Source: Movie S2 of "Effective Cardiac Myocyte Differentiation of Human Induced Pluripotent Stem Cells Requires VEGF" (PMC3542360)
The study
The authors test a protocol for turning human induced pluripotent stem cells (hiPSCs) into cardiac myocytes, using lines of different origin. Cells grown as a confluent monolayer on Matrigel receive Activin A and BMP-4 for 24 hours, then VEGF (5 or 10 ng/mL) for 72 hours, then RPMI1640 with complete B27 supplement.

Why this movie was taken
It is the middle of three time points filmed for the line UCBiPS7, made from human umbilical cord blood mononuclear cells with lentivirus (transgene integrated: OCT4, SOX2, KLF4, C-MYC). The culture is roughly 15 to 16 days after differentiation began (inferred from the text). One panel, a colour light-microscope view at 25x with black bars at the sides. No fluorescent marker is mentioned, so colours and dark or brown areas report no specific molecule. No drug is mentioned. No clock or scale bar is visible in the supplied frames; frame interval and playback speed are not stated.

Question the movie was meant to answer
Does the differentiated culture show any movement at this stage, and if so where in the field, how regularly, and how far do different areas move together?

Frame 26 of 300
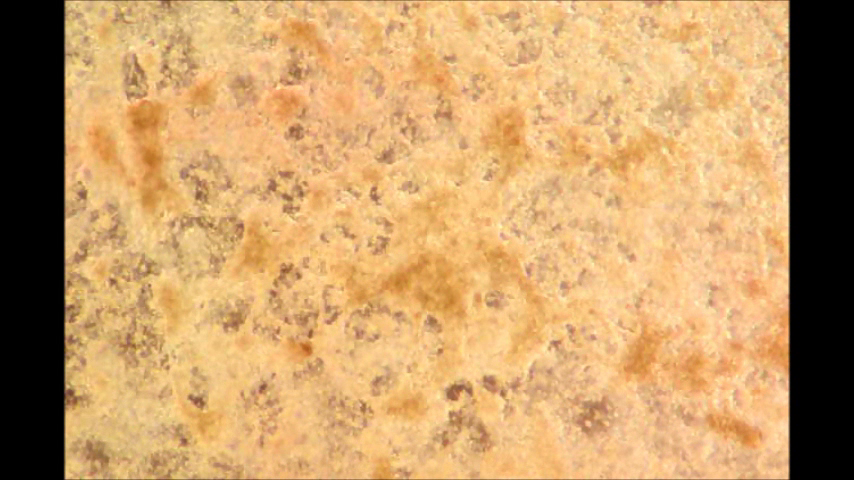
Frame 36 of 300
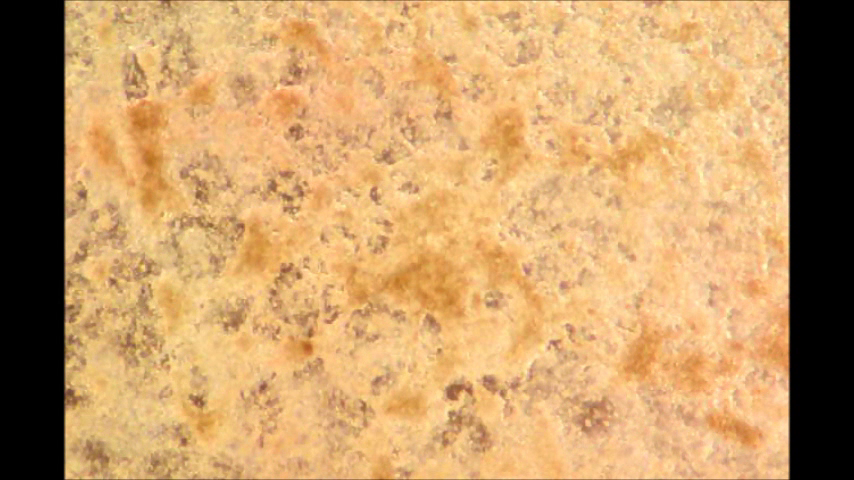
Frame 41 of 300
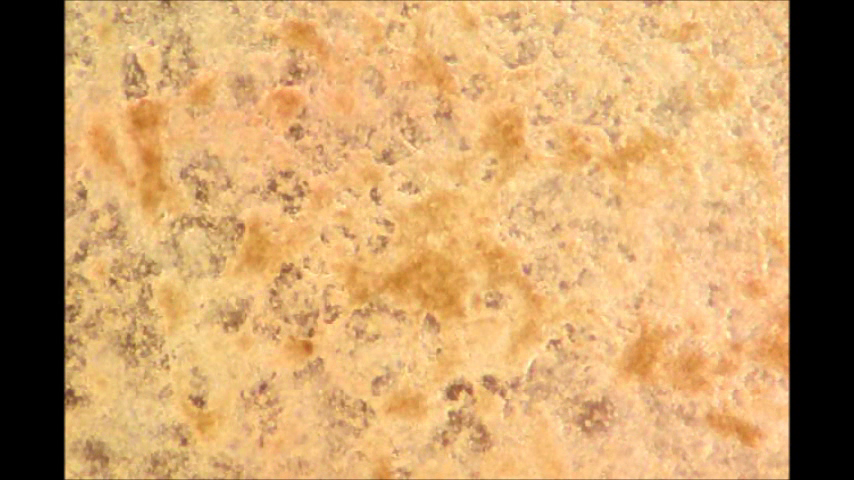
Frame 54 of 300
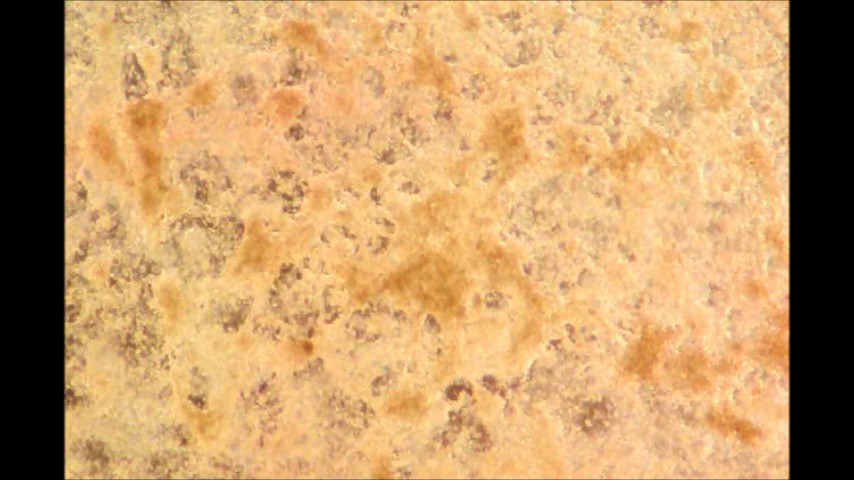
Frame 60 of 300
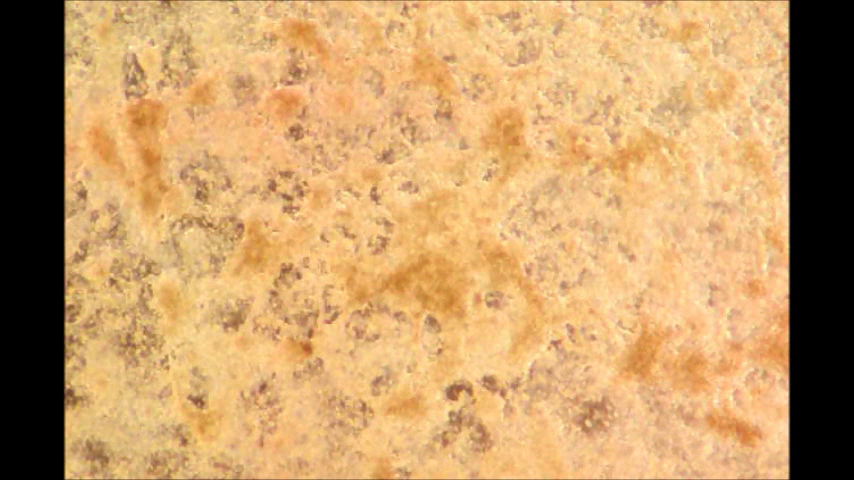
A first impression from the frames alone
A long, repeatable pause of about ten frames separates the strand from the centre, more than half of one contraction. In all three beats the strand shortens first, at about frames 24, 153 and 255. The central domain follows at about frames 35, 163 and 266, although cells inside that domain start within a few frames of each other. The pause is more than half of the roughly 18-frame contraction, so it holds without knowing the frame interval. It hardly changes when the interval falls from about 129 to 102 frames, which argues against two unlinked pacemakers. Inference: the sheet contains fast, well-coupled islands joined by a very slow step, loosely like an atrioventricular delay. The step could be a thin myocyte bridge, poorly coupled or nodal-like cells, passive conduction through non-myocytes, or stretch triggering. The background does not predict this compartment structure.

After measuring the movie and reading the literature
Heart cell islands beat in fixed delayed sequence
In one movie of young stem-cell-derived heart muscle, a patch at the left contracted first in all three beats and the large central patch followed after a nearly fixed pause at a sharp border, which suggests, without proving it, a weak and slow link between them.

What joins the strand to the centre cannot be tested here: the movie shows contraction, not voltage or calcium, and nothing is stained. What is seen is an order of contraction.

In 3 of 3 beats the dense strand at the left, with small nodules above and below it, contracts first, at frames 24, 153 and 256. The broad centre follows at 35, 164 and 266, and a second tracker agrees. The delay is 10.9, 10.7 and 10.5 frames although the interval falls from 129 to 103; each contraction lasts 18-21 frames. The observation therefore holds, with timing good to about one frame because every fifth frame is a duplicate.

Two details change the picture. The sharpest step lies beside a nodule below the strand, where onset jumps about 8 frames in 8 pixels, while the centre fires over about 4 frames across 350 pixels. And it is one of several steps: patches farther right follow at about 14, 17, 23 and 28 frames.

Unlinked pacemakers would not keep such timing; in S1, day 1 of beating in the same line, neighbouring rhythms of about 60, 65 and 72 frames slide past each other. In S3, day 10, a bottom band leads, the left domain follows in 12 of 12 beats and the right in 11 of 12, missing one that the left still made. The delay before that miss rose only unevenly, by two or three frames, and only one of two long intervals was followed by a short delay, so I do not claim progressive lengthening. The step repeats in 1 of 5 other movies opened. S4, from the other line, has fixed lags but no gap; S5 and S6 could not be measured.

I infer a weak electrical link in this field, about 65% likely. Stretch triggering is not excluded, since the near edge of the centre is pulled about 0.1 pixel before contracting. Nor is a wave from outside the view, or a mismatch between excitation and contraction order, as reported in such sheets (PMC7511828). The atrioventricular comparison is only an analogy.

The source paper, in the passages and Figures 3, 5 and 7 that I viewed, reports no delay. The nearest known result is a step delay of about 100 ms, sometimes with block, across a fibroblast spheroid placed between myocyte spheroids (PMC5929561). What remains is a spontaneous example in an undisturbed sheet: real, modestly interesting, and of a known kind.

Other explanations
1. Two unlinked pacemakers. Against: delay constant within 0.5 frame in 3 of 3 beats; really unlinked patches in S1 have intervals of about 60.5, 65 and 72 frames and slip several frames a beat. Likelihood 0.03.
2. Simultaneous excitation with different delay to contraction. For: PMC7511828 reports contraction order that need not match excitation order. Against: needs about 8 frames' difference across an 8-px grid step with each side uniform, and it does not explain the missed beat in S3. Not testable without voltage. 0.10.
3. Stretch triggering. For: tissue between is pulled 0.18-0.21 px towards the strand and the near edge of the centre 0.06-0.11 px during strand contraction. Against: the pull comes about 10 frames earlier and the whole centre fires almost together. Not excluded; 0.10.
4. A wave from outside the view reaching left and centre by separate routes. The leading patch lies near the left edge; parts of the lower centre fire as early as its left edge. Not excluded; 0.10.
5. Artefact of pulldown, drift or tracking blur. Against: two trackers agree, step exceeds the 1-frame limit. 0.02.

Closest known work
Nearest: PMC5929561 (opened passages): myocyte spheroids fused with a fibroblast spheroid between; discontinuous propagation with a localized step delay (102 versus 6 ms) and block in 9 of 35. Same: quick islands, localized step, occasional failure. Differs: engineered, stimulated, voltage mapped, bridge known. Left as new: a spontaneous example in an undisturbed hiPSC-derived sheet, seen as contraction only.
PMC3123623 (opened): two single myocytes joined by one or two fibroblasts, delays 0.7-11 ms; same principle, far smaller.
PMC7511828 (opened): field potential and motion vectors in hiPSC-CM sheets; contraction order need not match excitation order; the main caution here.
PMC4700458 (opened): hESC-CM clusters with smooth activation, typically under 15 ms; a contrast.
PMC5339708 (opened): hESC-CM monolayer on electrodes, velocity about 35 to 120 mm/s; no step in passages read.
PMC10891142 (abstract only): simulated delays and block through fibroblasts.

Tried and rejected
Frame differencing showed duplicates but not beats. Lengthening of the delay at the shorter interval in S2: not found (10.9, 10.7, 10.5). Lengthening before the dropped beat in S3: weak and uneven, withdrawn as a main argument. Repeat in the other line: S4 has fixed lags but no gap; S5 and S6 unusable with these trackers, since motion direction and phase are ambiguous. Two jobs gave incomplete or no output and were rerun.

